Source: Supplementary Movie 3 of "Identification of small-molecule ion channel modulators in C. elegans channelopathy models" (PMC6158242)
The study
The authors express modified human hERG potassium channels in C. elegans, driven by the unc-103 promoter (described as active in head neurons and vulva muscles), and use locomotion and egg-laying as readouts when screening small molecules for channel modulators.

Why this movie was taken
It is one of three movies documenting the phenotype of each strain: wild-type N2 (Movie 1), hERG chimera/A536W (Movie 2) and hERG chimera/A536W/A561V (Movie 3, this one). The channel is a human-worm chimera fused to GFP; A536W is a gain-of-function mutation and A561V is a mutation associated with long-QT syndrome. No drug treatment is mentioned for this movie. It is a single-panel transmitted-light view of freely moving worms on an agar plate; no fluorescence is shown, so the GFP is not visible. Small oval objects on the plate are eggs, as marked in the paper's similar still images. There is no printed clock or scale bar, and frame interval and scale are not stated. The file has 150 frames, of which about 79 are distinct.

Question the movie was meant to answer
How do worms carrying this double-mutant channel move, and what is their egg-laying phenotype?

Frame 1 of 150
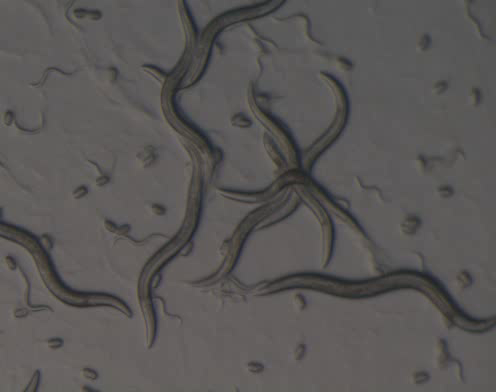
These are C. elegans worms on agar, where undulation and egg laying both depend on electrically excitable muscle. To crawl, motor neurons contract body-wall muscle on the dorsal and ventral sides in alternation, so that a bend travels along the body; to lay, vulval muscles driven largely by HSN and VC neurons open the vulva and expel eggs from the uterus. ERG-type potassium channels, hERG in humans and UNC-103 in worms, normally help repolarise such cells and restrain their firing. A gain-of-function mutation like A536W should pass too much potassium current and silence the cells, causing sluggishness and egg retention. A561V is known from human work to reduce hERG current, so adding it might offset A536W, and the movie tests whether the animals then move and lay.

Here the large worms hold smooth, shallow S-shaped bends, with neither limp straightness nor tight coiling, which fits patterned muscle tone, though one frame cannot show propulsion. Several worms of differing size lie tangled together near the centre, perhaps by aggregation or chance. Many eggs lie scattered singly or in pairs among hair-thin young larvae, so eggs have been laid and some have probably hatched outside the mother. This argues against a complete egg-laying block, but not for a normal rate.

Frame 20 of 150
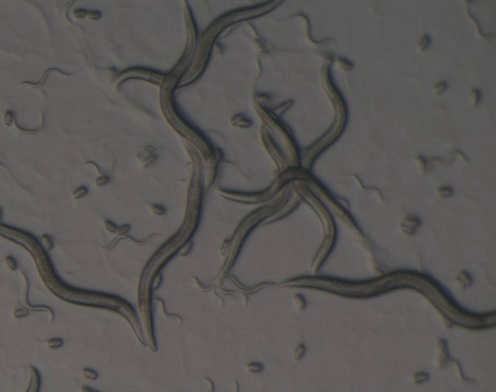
The motor circuit is generating propulsion, at least in some animals. The worm at the left edge glides ahead until its leading end meets its neighbour's tip, and the one near the lower right draws its tapered, probably tail, end forward. Their bends stay nearly fixed on the agar while the body slides through them, as expected when the bending wave travels backward along the body at the speed the worm advances, gripping its groove with little slip. In the upper pair, one animal pushes its front out from beneath its partner and curves the tip while its rear is drawn in, and the partner's tapering tail slides down toward the long central worm.

In the tangle, the crossing point stays put but animals slide through it: a lower tail withdraws by more than a tenth of a body length, a new tip emerges at the upper left, and other free ends extend or bend. The long central worm itself travels little. A536W's silencing is therefore incomplete here, consistent with A561V offsetting it, though without a time scale the speed cannot be judged normal. Some larvae shift posture, but no egg is clearly expelled.

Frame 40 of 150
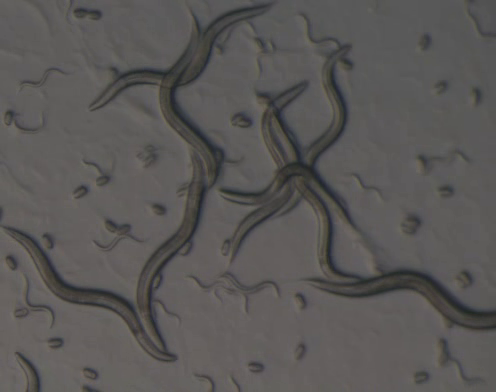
The propelling wave is working in most of the adults. The left-edge worm has crossed its neighbour's tip and brought its own tapered rear into view. In the upper pair, one animal pushes its free end outward while its opposite end is drawn in, and the other slides down along the long worm. Each body follows its own bends, so excitation still seems to pass in sequence along the body-wall muscle.

The tangle keeps sorting itself: three ends extend outward while the lower-left end and a thin, tail-like end retract, so animals are sliding through the crossing. One tip meets the large lower-right worm and turns along its flank instead of reversing, probably steered by contact. The long central worm only creeps, so activity varies between individuals.

A narrow tip now pokes out from beneath that worm's flank, just where the sliding partner's front end runs underneath. It is paired with no oval body on the agar, so it is most likely the partner's head emerging on the far side and not an egg being laid.

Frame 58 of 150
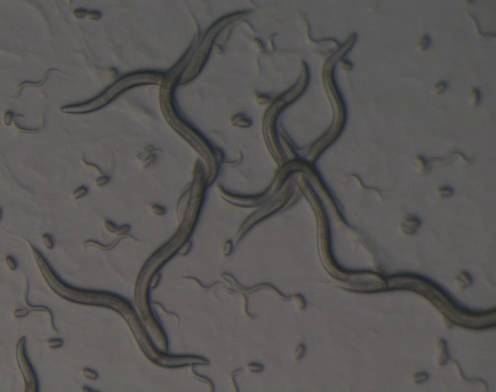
Head motor circuits are still producing new bends, and body-wall muscle is passing them backward. The left-edge worm's leading end swings away from its old heading, starting a fresh curve, while its tapered rear follows the existing path. The unc-103 promoter is reported to be active in head neurons, so repeated head bending suggests the double-mutant channel is not silencing that circuit completely.

In the upper pair, one animal again pushes its free end outward as its opposite end draws in. The large lower-right worm pulls its tail forward, and the worm touching it slides along the flank in the same direction, supporting contact steering. The tangle is loosening only slowly: two upper ends extend while a lower tail and an inner end withdraw. The long central worm hardly travels.

The tip at its flank lengthens, bends down along the body and becomes a bowed, widening outline. That is what the sliding partner's head and neck would do as it crosses under the long worm and turns along it, another case of a front end following a neighbour's side. Some young larvae crawl, but I see no expulsion.

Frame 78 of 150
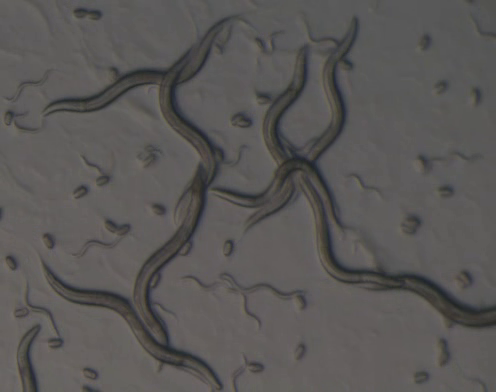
Steering and propulsion are now visibly linked in the left-edge worm. Its leading end hooks sharply to one side, then opens out as the animal advances along the new heading. Meanwhile the thin tail is drawn forward along the old track by a little under a tenth of a body length. Head muscles probably set each bend, and motor neurons, partly through stretch feedback known from other work, repeat it down the body.

The upper worm likewise pushes on and turns its tip while its opposite end is drawn in. In the tangle, two upper ends and one lower end extend as another tail withdraws. At lower right, the contacting worm's tip briefly crosses its neighbour, then lines up with its body, so contact guides it only loosely. The long central worm still hardly travels, its lower end now hidden beneath the left-edge worm.

A short projection appears at the left-edge worm's flank near that hidden end. It is thinner than an egg and pointed, so it is more likely a pinned larva than laying. I see no expulsion, and the eggs on the central worm's flank stay put. Wild-type worms lay in bouts separated by roughly 20 minutes (PMC5142809), so a short quiet spell does not show retention.

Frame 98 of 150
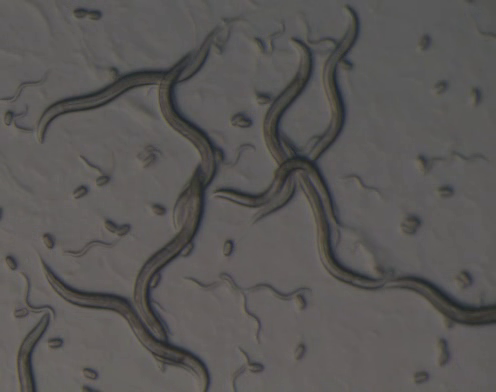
Head bending and whole-body propulsion come apart here, which suggests partly separate circuit control. In the left-edge worm, the front swings into a new curve while its pointed tail barely moves, so the head circuit is active without much net advance. The upper worm couples the two: its head curves into a new path as its tail is drawn in behind, so the wave still reaches its rear.

In the tangle, both upper ends extend and bend, one hooking sharply, while a lower tail withdraws slightly. The junction holds, so these animals progress slowly. The large lower-right worm draws its tapered tail forward, reducing its overlap with the contacting worm. That neighbour's tip does not clearly follow, so contact did not keep them aligned for long.

I see no expulsion. A small form near their junction grows clearer as the overlap shrinks, but it was already partly visible, so it is not evidence of laying.

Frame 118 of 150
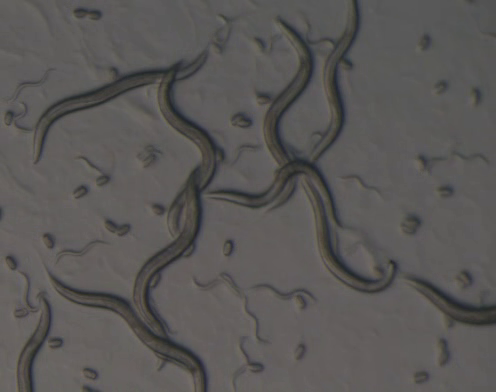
The head motor circuit can drive strong, sustained bends even in a worm that advances little. The tangle worm that met the lower-right animal curls its tip into a tight hook and holds it there while its neighbour's tail slides ahead and opens a gap. It neither followed that tail nor straightened after losing contact, which weakens my contact-steering idea and points to turning driven from within, probably one-sided contraction of head and neck muscle.

Elsewhere the wave still reaches the rear. The left-edge worm's pointed tail, nearly still before, is now drawn forward, so its earlier pause was temporary. The upper worm lowers its front as its opposite end withdraws, and its partner's upper end also draws in. That partner's body, bowed out at the long central worm's side, pushes outward and thickens, as expected when a wider part of it slides through the bend. In the tangle, the previously hooked upper end opens out and extends, yet the junction holds.

I see no expulsion.

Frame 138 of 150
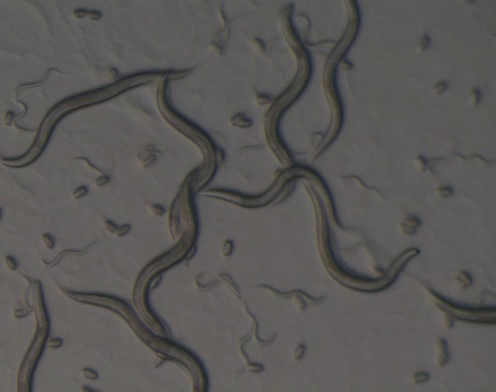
The head motor circuit releases strong bends as well as holding them, so the double-mutant channel is not locking these muscles in contraction. The hooked tangle worm unfurls smoothly and pushes its tip outward beyond its old reach, probably as contraction shifts to the opposite head and neck muscles. The upper worm's front, which pointed down, sweeps outward into a reversed curve while its opposite end draws in, so bending and propulsion stay coupled.

In the tangle, the longer upper end extends and changes its bend. The other upper animal's thin tail withdraws from the crossing, showing that the tangle can loosen slowly. The lower-right worm's tail also slides forward.

At lower left, another worm, which has been entering from the edge of the field, pushes its blunt head past the left-edge worm's tail. That tail is itself drawn away by about a tenth of a body length, faster than in the previous stretch, so the left-edge worm has fully resumed travel after its pause, even though its head is now out of view.

The existing eggs stay put and I see no expulsion.

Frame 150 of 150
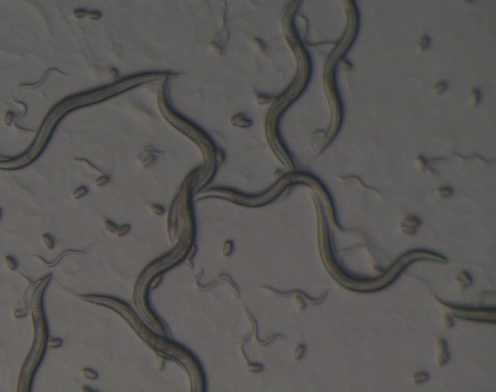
The head circuit is completing an alternation of bends, and the body follows through. The formerly hooked tangle worm first pushes its tip outward, then swings it over from pointing up to pointing slightly down. This adds an opposite bend ahead of the deep curve, which stays almost fixed on the agar. Its rear withdraws under the crossing animal until the thin tail lies beyond it, so excitation still appears to pass from head to tail, with dorsal and ventral muscles taking turns. The upper animals' rears have also been drawn out of the crossing or to its edge, so the tangle has nearly come apart and one arched worm is left across the old junction.

The lower-left worm extends and bends its blunt front, while nearby tails, including the upper worm's, are drawn forward. Of the two overlapping central worms, the lower still barely travels.

Over the whole movie, double-mutant animals move in coordinated waves, but unevenly. A561V probably reduces the A536W current, perhaps through the impaired channel trafficking known from human work (PMC6127669), though low expression could look similar. The eggs and larvae show earlier laying, but I see no expulsion, so the laying rate remains unknown.

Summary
C. elegans crawls by contracting dorsal and ventral muscle alternately, passing each bend from head to tail. ERG-type potassium channels damp firing in such excitable cells; in worm vulval muscle an ERG channel helps hold the quiet, non-laying state (PMC5142809). The movie (frames only, no clock) shows this machinery working in double-mutant animals.

From frame 1 to 150 the upper worm advances roughly 0.8 of a body length, its tail sliding along the path its front laid down. The left-edge worm advances until its front leaves the field by frame 98; its tail stops from frame 78 to 98 while its head swings, then moves on. The tangle comes apart by sliding: one upper animal's tail is free at frame 150, the other's is at the edge of the crossing, and the worm that hooked its tip at frame 118 has reversed the bend and drawn its rear through. One slow, arched animal remains. The long central shape is two overlapping bodies: one slides down and its head emerges at the other's flank from about frame 38, while the lower one only creeps. Eggs and larvae are present throughout, but I saw no expulsion.

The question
The movie answers it partly. For movement it is fairly clear: the animals propagate coordinated bends and go forward, at unequal rates, and are not paralysed. The companion movies help. In Movie 2 (A536W alone) two worms keep the same body posture throughout and only their head ends shift. In Movie 1 (wild type) worms crawl freely, and one that could be followed advances about 0.8 of a body length. The double mutant therefore looks much closer to wild type than to A536W, which supports A561V offsetting A536W. Equal speed cannot be claimed, because frame intervals are not stated.

For egg laying, many eggs and young larvae at frame 1 show that laying is not abolished, provided that these adults laid them. Movie 1 also shows eggs, whereas I could find none in Movie 2's small field. Eggs that seem to appear, such as the one below the tangle, were already there beside a body that moved off. Rate, retention and egg stage at laying remain unknown.

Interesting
1. Sustained forward runs. In the sampled frames I saw no clear reversal, even after contact between worms. The channel in head neurons might alter reversal commands, or the clip may simply be short. Low confidence. Test: score spontaneous and touch-evoked reversals in all three strains with timed tracking.

2. Uneven activity. The lower central worm and the arched tangle worm move far less than the upper worm (frames 1 to 150), and the left-edge worm pauses with its head still active (frames 78 to 98). Channel expression might differ between animals, or some may be dwelling or older. Confident in the difference, not the cause. Test: track age-matched individuals, then measure each one's channel-GFP and compare it with speed.

3. Larvae beside eggs. Several thin larvae keep one end at or near an egg while changing posture, including one on the right that extends from frame 1 to 150. They may be leaving eggshells, or simply resting against eggs. Low confidence. Test: image at higher magnification for empty shells, and stage freshly laid eggs, since retained eggs are laid at later stages.

